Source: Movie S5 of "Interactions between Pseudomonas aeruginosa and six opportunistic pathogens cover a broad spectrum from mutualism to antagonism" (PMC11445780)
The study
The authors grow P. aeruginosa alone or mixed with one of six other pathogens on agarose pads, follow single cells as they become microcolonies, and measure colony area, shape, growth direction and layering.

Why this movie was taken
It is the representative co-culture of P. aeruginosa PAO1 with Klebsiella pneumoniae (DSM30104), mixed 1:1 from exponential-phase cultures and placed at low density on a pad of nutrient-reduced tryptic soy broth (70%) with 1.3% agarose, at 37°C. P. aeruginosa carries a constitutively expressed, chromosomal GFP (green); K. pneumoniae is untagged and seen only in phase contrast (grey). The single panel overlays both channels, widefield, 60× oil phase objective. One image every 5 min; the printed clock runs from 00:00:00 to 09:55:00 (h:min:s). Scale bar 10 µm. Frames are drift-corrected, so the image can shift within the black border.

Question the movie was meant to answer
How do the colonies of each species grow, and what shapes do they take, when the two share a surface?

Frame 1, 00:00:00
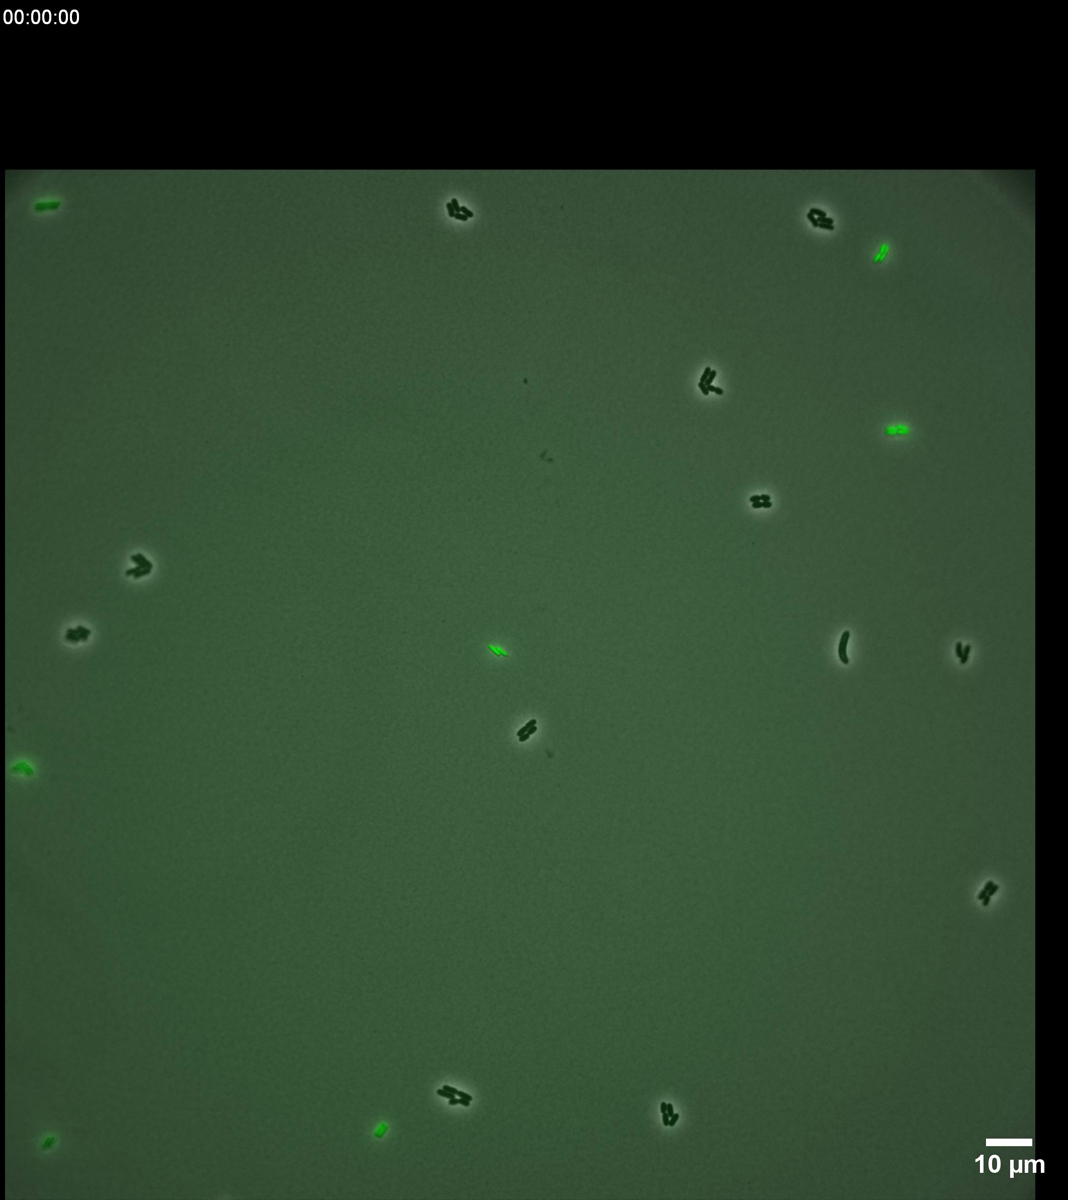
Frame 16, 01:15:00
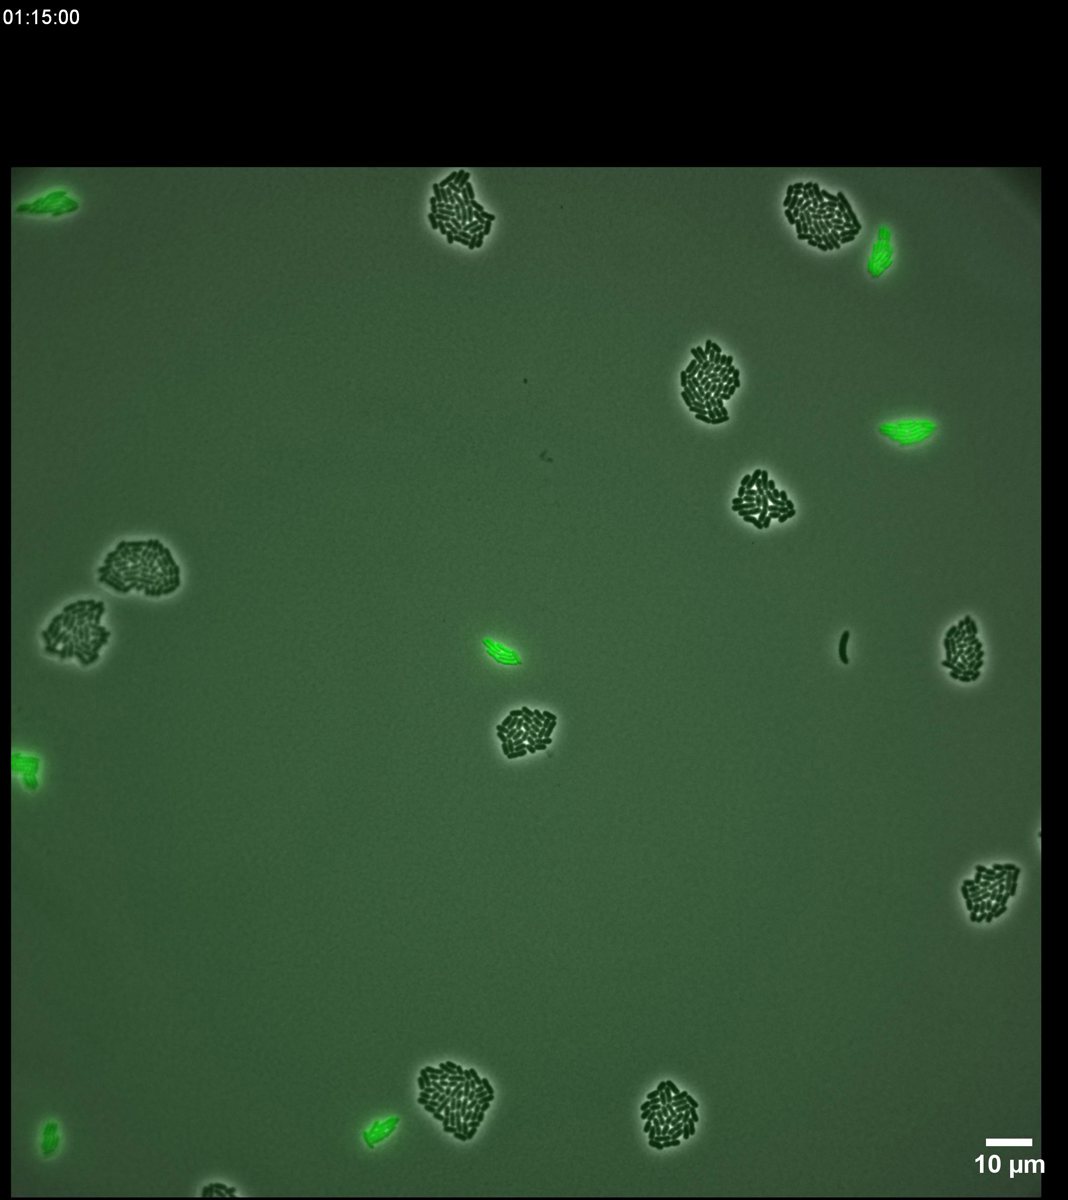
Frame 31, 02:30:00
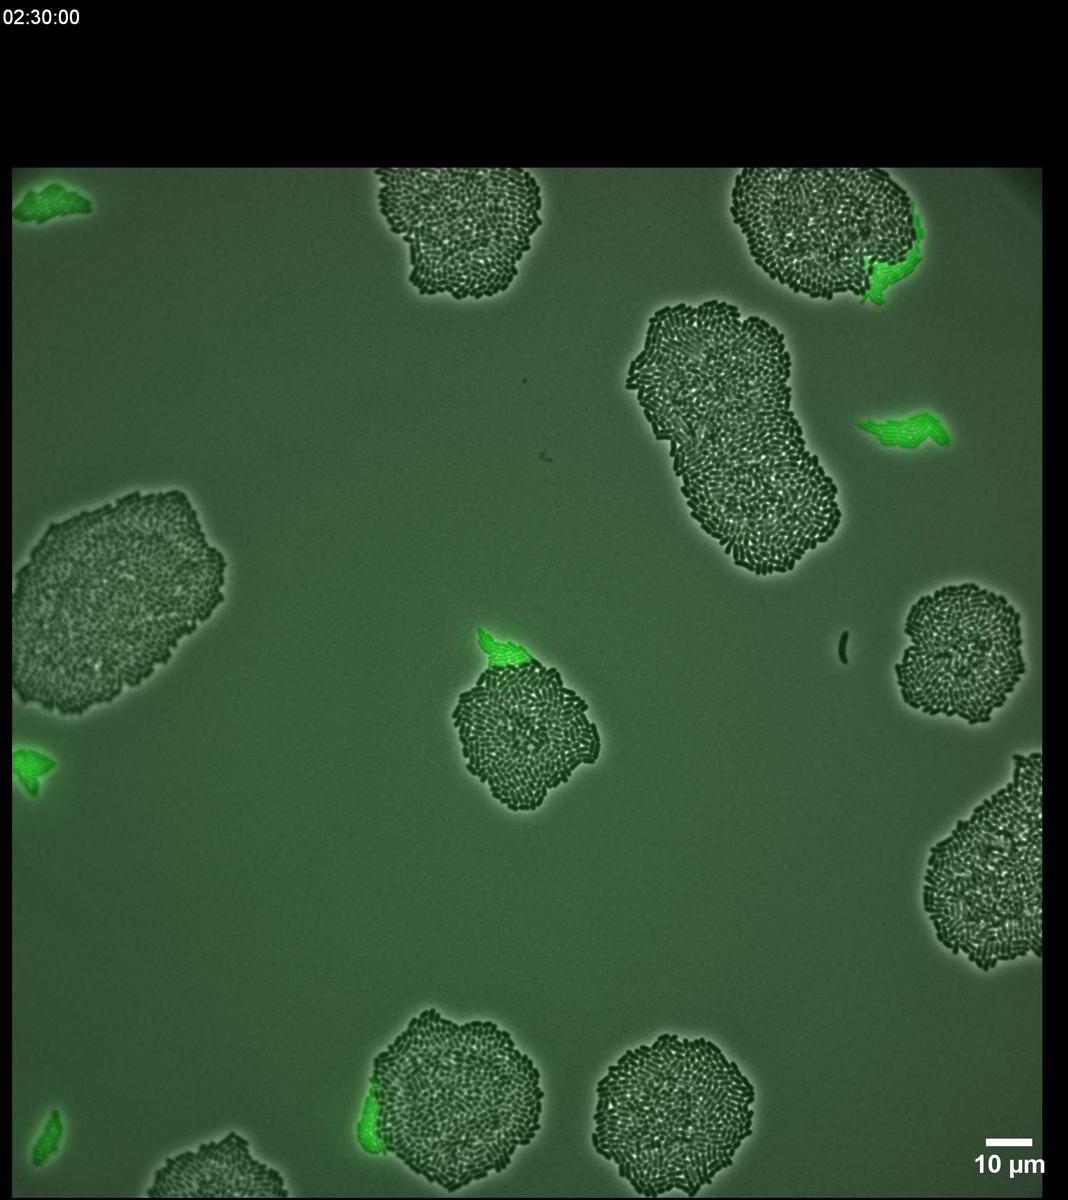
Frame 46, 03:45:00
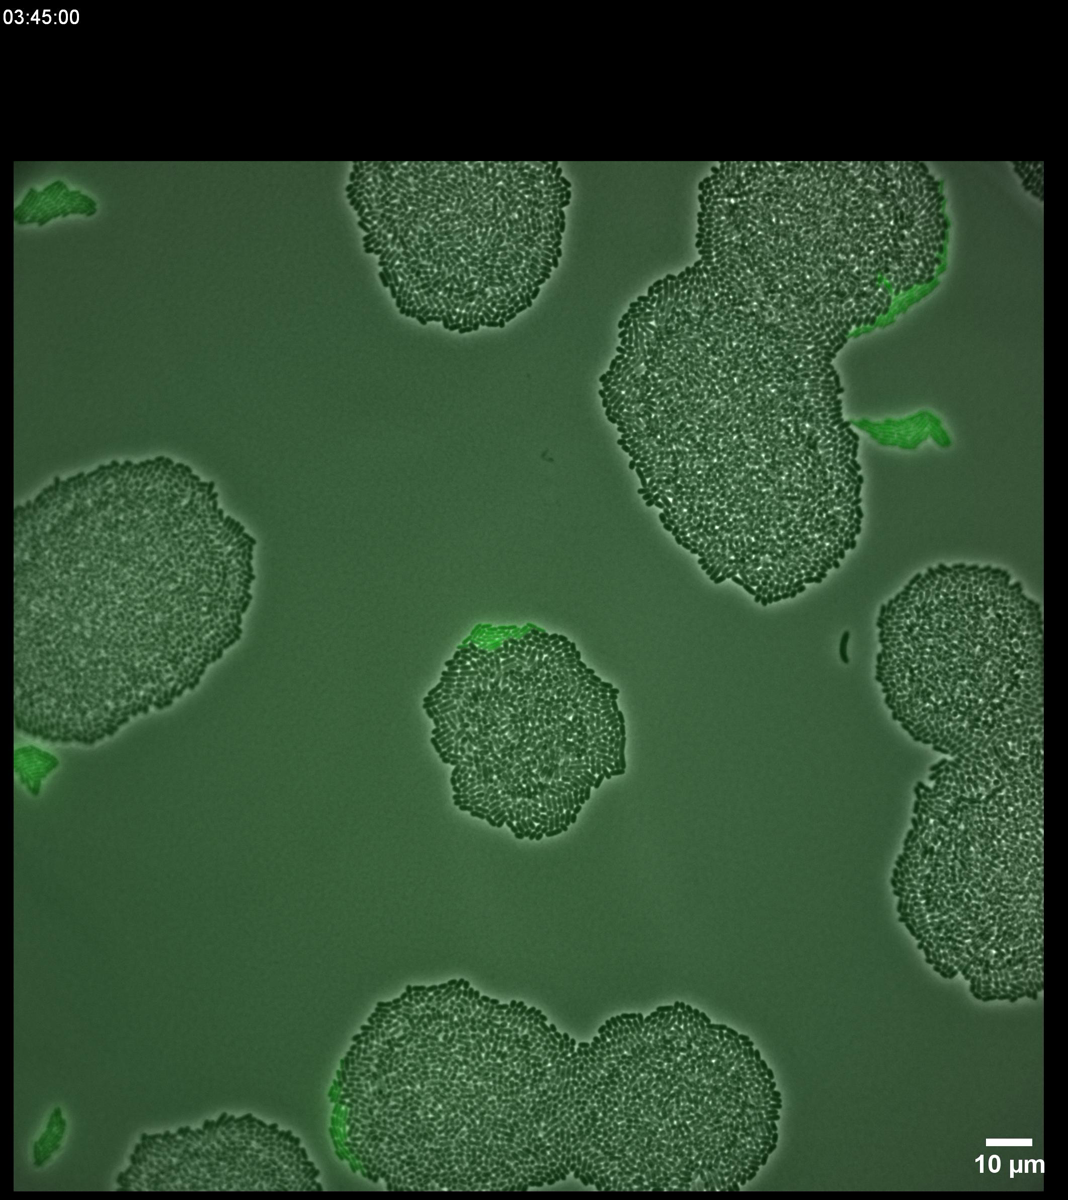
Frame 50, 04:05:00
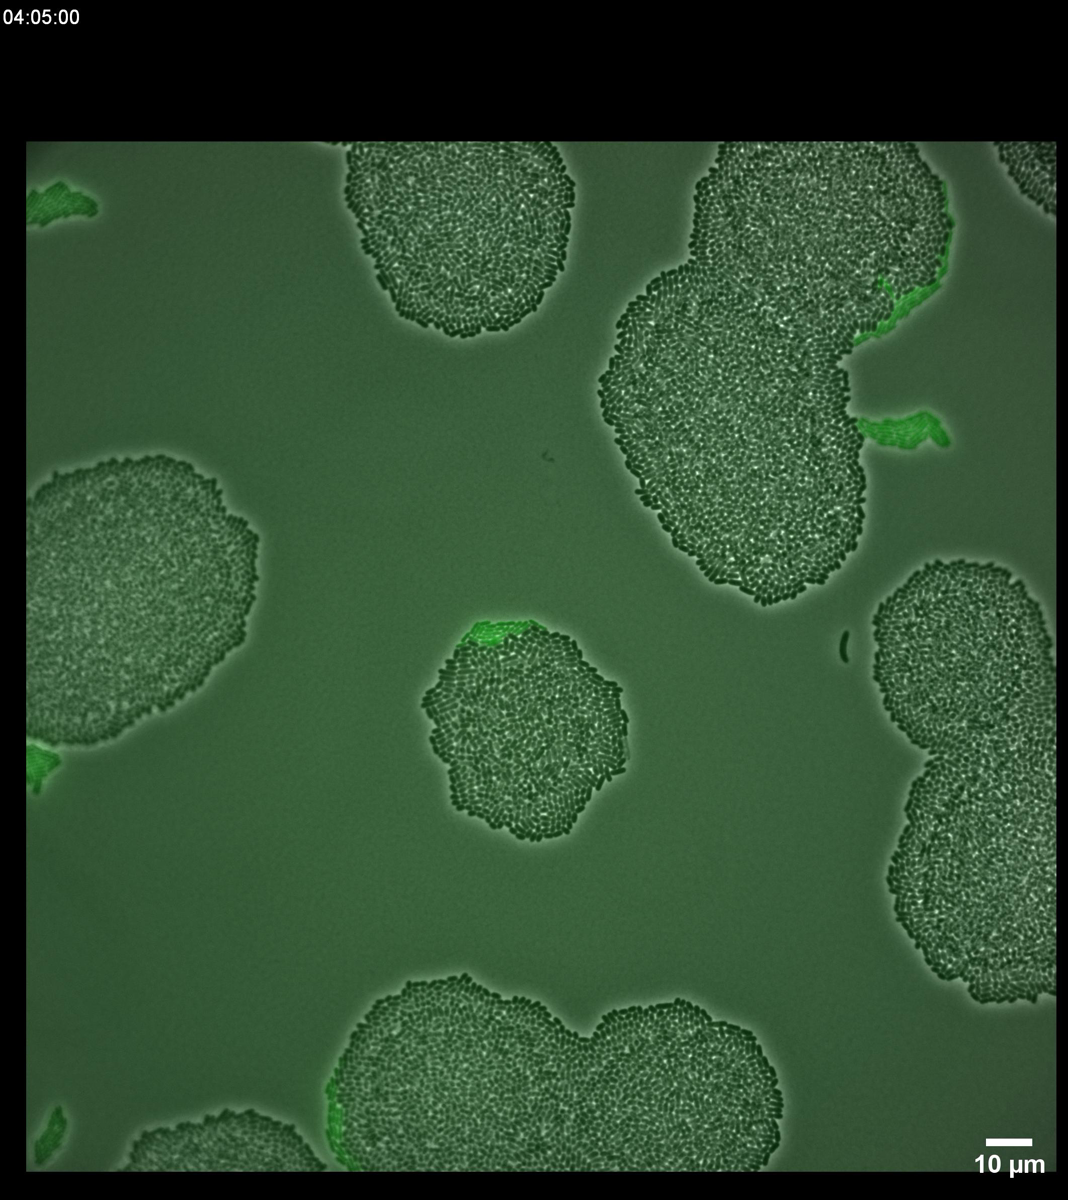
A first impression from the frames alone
P. aeruginosa stops growing field-wide within about 10 min, while K. pneumoniae keeps doubling for at least another 25 min. Seen: groups that doubled about every 35 min nearly stop enlarging at about 01:45, whether or not Klebsiella touches them, with open pad all around. Klebsiella colonies keep expanding quickly past 02:10. Synchrony between touched and isolated groups argues against contact or crowding and for a diffusible change. Inference: one threshold in the pad (oxygen, iron, pH or a Klebsiella product) stops P. aeruginosa but not Klebsiella, which can ferment. A resource needed equally by both species would not predict this order.

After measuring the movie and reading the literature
Pseudomonas halts abruptly; Klebsiella only hesitates, then continues
About 1 h 43 min into the movie all seven measured Pseudomonas groups almost stop growing within two or three frames and dim by about a fifth, while neighbouring Klebsiella colonies slow for about ten minutes and grow on, which fits, but does not prove, that the shared pad ran out of oxygen.

The decisive control, a density-matched P. aeruginosa monoculture, has no movie, and oxygen was not measured; the cause below is therefore inference.

The event itself is clear. P. aeruginosa and Klebsiella grow exponentially for about 1 h 40 min, doubling in about half an hour and 22 min. Then 7 of 7 measured P. aeruginosa groups break at frames 21.2-22.3, from 0.95-1.38/h to 0.07-0.15/h. Five of the seven were not touching visible Klebsiella; the farthest lay 95 um away, although unseen colonies outside the frame may be closer. Individual cells visibly cease elongating in the two groups viewed closely. The first reader's observation is confirmed.

Two signs were missed. Klebsiella slows in the same frames, to about half, in 4 of 5 colonies, and recovers; one of these colonies shows the dip in only one of two masks. P. aeruginosa GFP falls 18-24% in 7 of 7 groups while background stays steady.

In the E. coli movie the same three signs appear together: P. aeruginosa near-stop, GFP drop, and E. coli slowing to 0.7/h before recovering to about 1.4/h. In the other four movies P. aeruginosa also slows and dims, abruptly with E. faecium and S. aureus, gradually and partially with A. baumannii and B. cenocepacia. The A. baumannii colony measured stops as P. aeruginosa slows, as expected of a strict aerobe. So the full set is seen in 2 of 6 movies, one field each.

Pad-wide oxygen exhaustion fits best: the gene frames were sealed, with air channels as supply. Several results do not fit neatly. P. aeruginosa still grows at about 0.4/h after slowing with A. baumannii, and GFP there begins to fall first; S. aureus shows no clear pause; and Klebsiella on a neighbouring pad did not change P. aeruginosa monoculture fitness. Glucose exhaustion or a diffusible product remain possible. Pushing cannot explain groups that were not touched.

The paper reports the outcome as amensalism or exploitation, starting before contact. It proposes pushing, secreted compounds, contact killing and volatiles; passages read do not propose oxygen. Figs 2 and 3 show averaged linear curves that hide the break. Figs 4-6 were read only as captions because no calls remained.

Nearest opened work, from the same laboratory, describes P. aeruginosa arrest on contact with S. aureus. What remains new is a contact-independent synchronous stop with a GFP drop and partner pause. Sealed-pad oxygen decline is already known (abstract), so this is a new case of a known kind. The deciding test is an oxygen sensor, or nitrate in the pad, beside a density-matched monoculture.

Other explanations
1) Exhaustion of a preferred nutrient (e.g. glucose), with a diauxic pause in Klebsiella and E. coli: about 0.15. For: partner pause and sharpness. Against: PA grows on amino acids and should not stop and dim together; A. baumannii does not depend on glucose (established knowledge). Not tested.
2) Diffusible Klebsiella product (acid, toxin, volatile): about 0.12. For: field-wide; the authors suspect secreted compounds and volatiles. Against: the producer slows in the same 5-10 min, and PA slows and dims in 5 of 5 other partner movies; a rising product would usually act gradually. Acid may contribute to the GFP decline after frame 32.
3) Iron or another PA-limiting nutrient: about 0.05. Against: stored iron should give a slow decline, and no Klebsiella pause.
4) Contact, crowding or pushing: <0.02 as cause here. Five of 7 groups were not touching visible Klebsiella at frame 20 and stop at the same time. It is a real confounder in the S. aureus movie.
5) Imaging artefact (focus, exposure, shortened interval): <0.02. Background is flat, PA does not resume, and it recurs at other clock times.

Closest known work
Nearest opened: PMC8426923 (keyword passages), same lab's sealed-pad assay of PA with S. aureus, reporting PA 'growth arrest' on contact. Same: PA halts while the partner grows on. Differs: attributed to contact; oxygen appears only as air channels in the passages returned. What is left as new: stop in groups not touching the partner, synchronous across 7 of 7 groups, with the GFP drop and the partner pause.
PMC12407999 (opened at keyword passages): PA restriction of Klebsiella by phenazines depends on oxygen. Same: oxygen decides the outcome. Differs: opposite direction; not microcolonies.
PMC3073907 (not opened, abstract only): oxygen will gradually decline in sealed pads; a technical warning, no co-culture.
PMC10623331 (not opened, abstract only): GFP needs oxygen to mature; PA can use nitrate.
PMC4407587, PMC12239573 (not opened, listings only): PA-Klebsiella competition by PA genes or rhamnolipid displacement.

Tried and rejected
Distance dependence of stop time: none apparent, n = 7 groups. Exposure and focus: no jump. Whole-field partner area by dark threshold was unreliable in the other movies; cropped texture masks worked for E. coli, A. baumannii and S. aureus but failed for E. faecium, and B. cenocepacia was not measured. S. aureus rates before the stop were 0.6-1.06/h and 0.66-0.70 during frames 40-43, within scatter. Klebsiella masks merge, fragment or become multi-layered after about frame 28, so later rates were not used. TR2 disagrees between masks (2.90 versus 1.08/h at 21>22). First run on the other movies returned nothing and was repeated. PA area is thresholded on GFP relative to its own peak, so dimming could bias it slightly; the zoomed cells show the stop independently. Not run: monoculture control, replicates, single-cell elongation, Figs 4-6 as images.

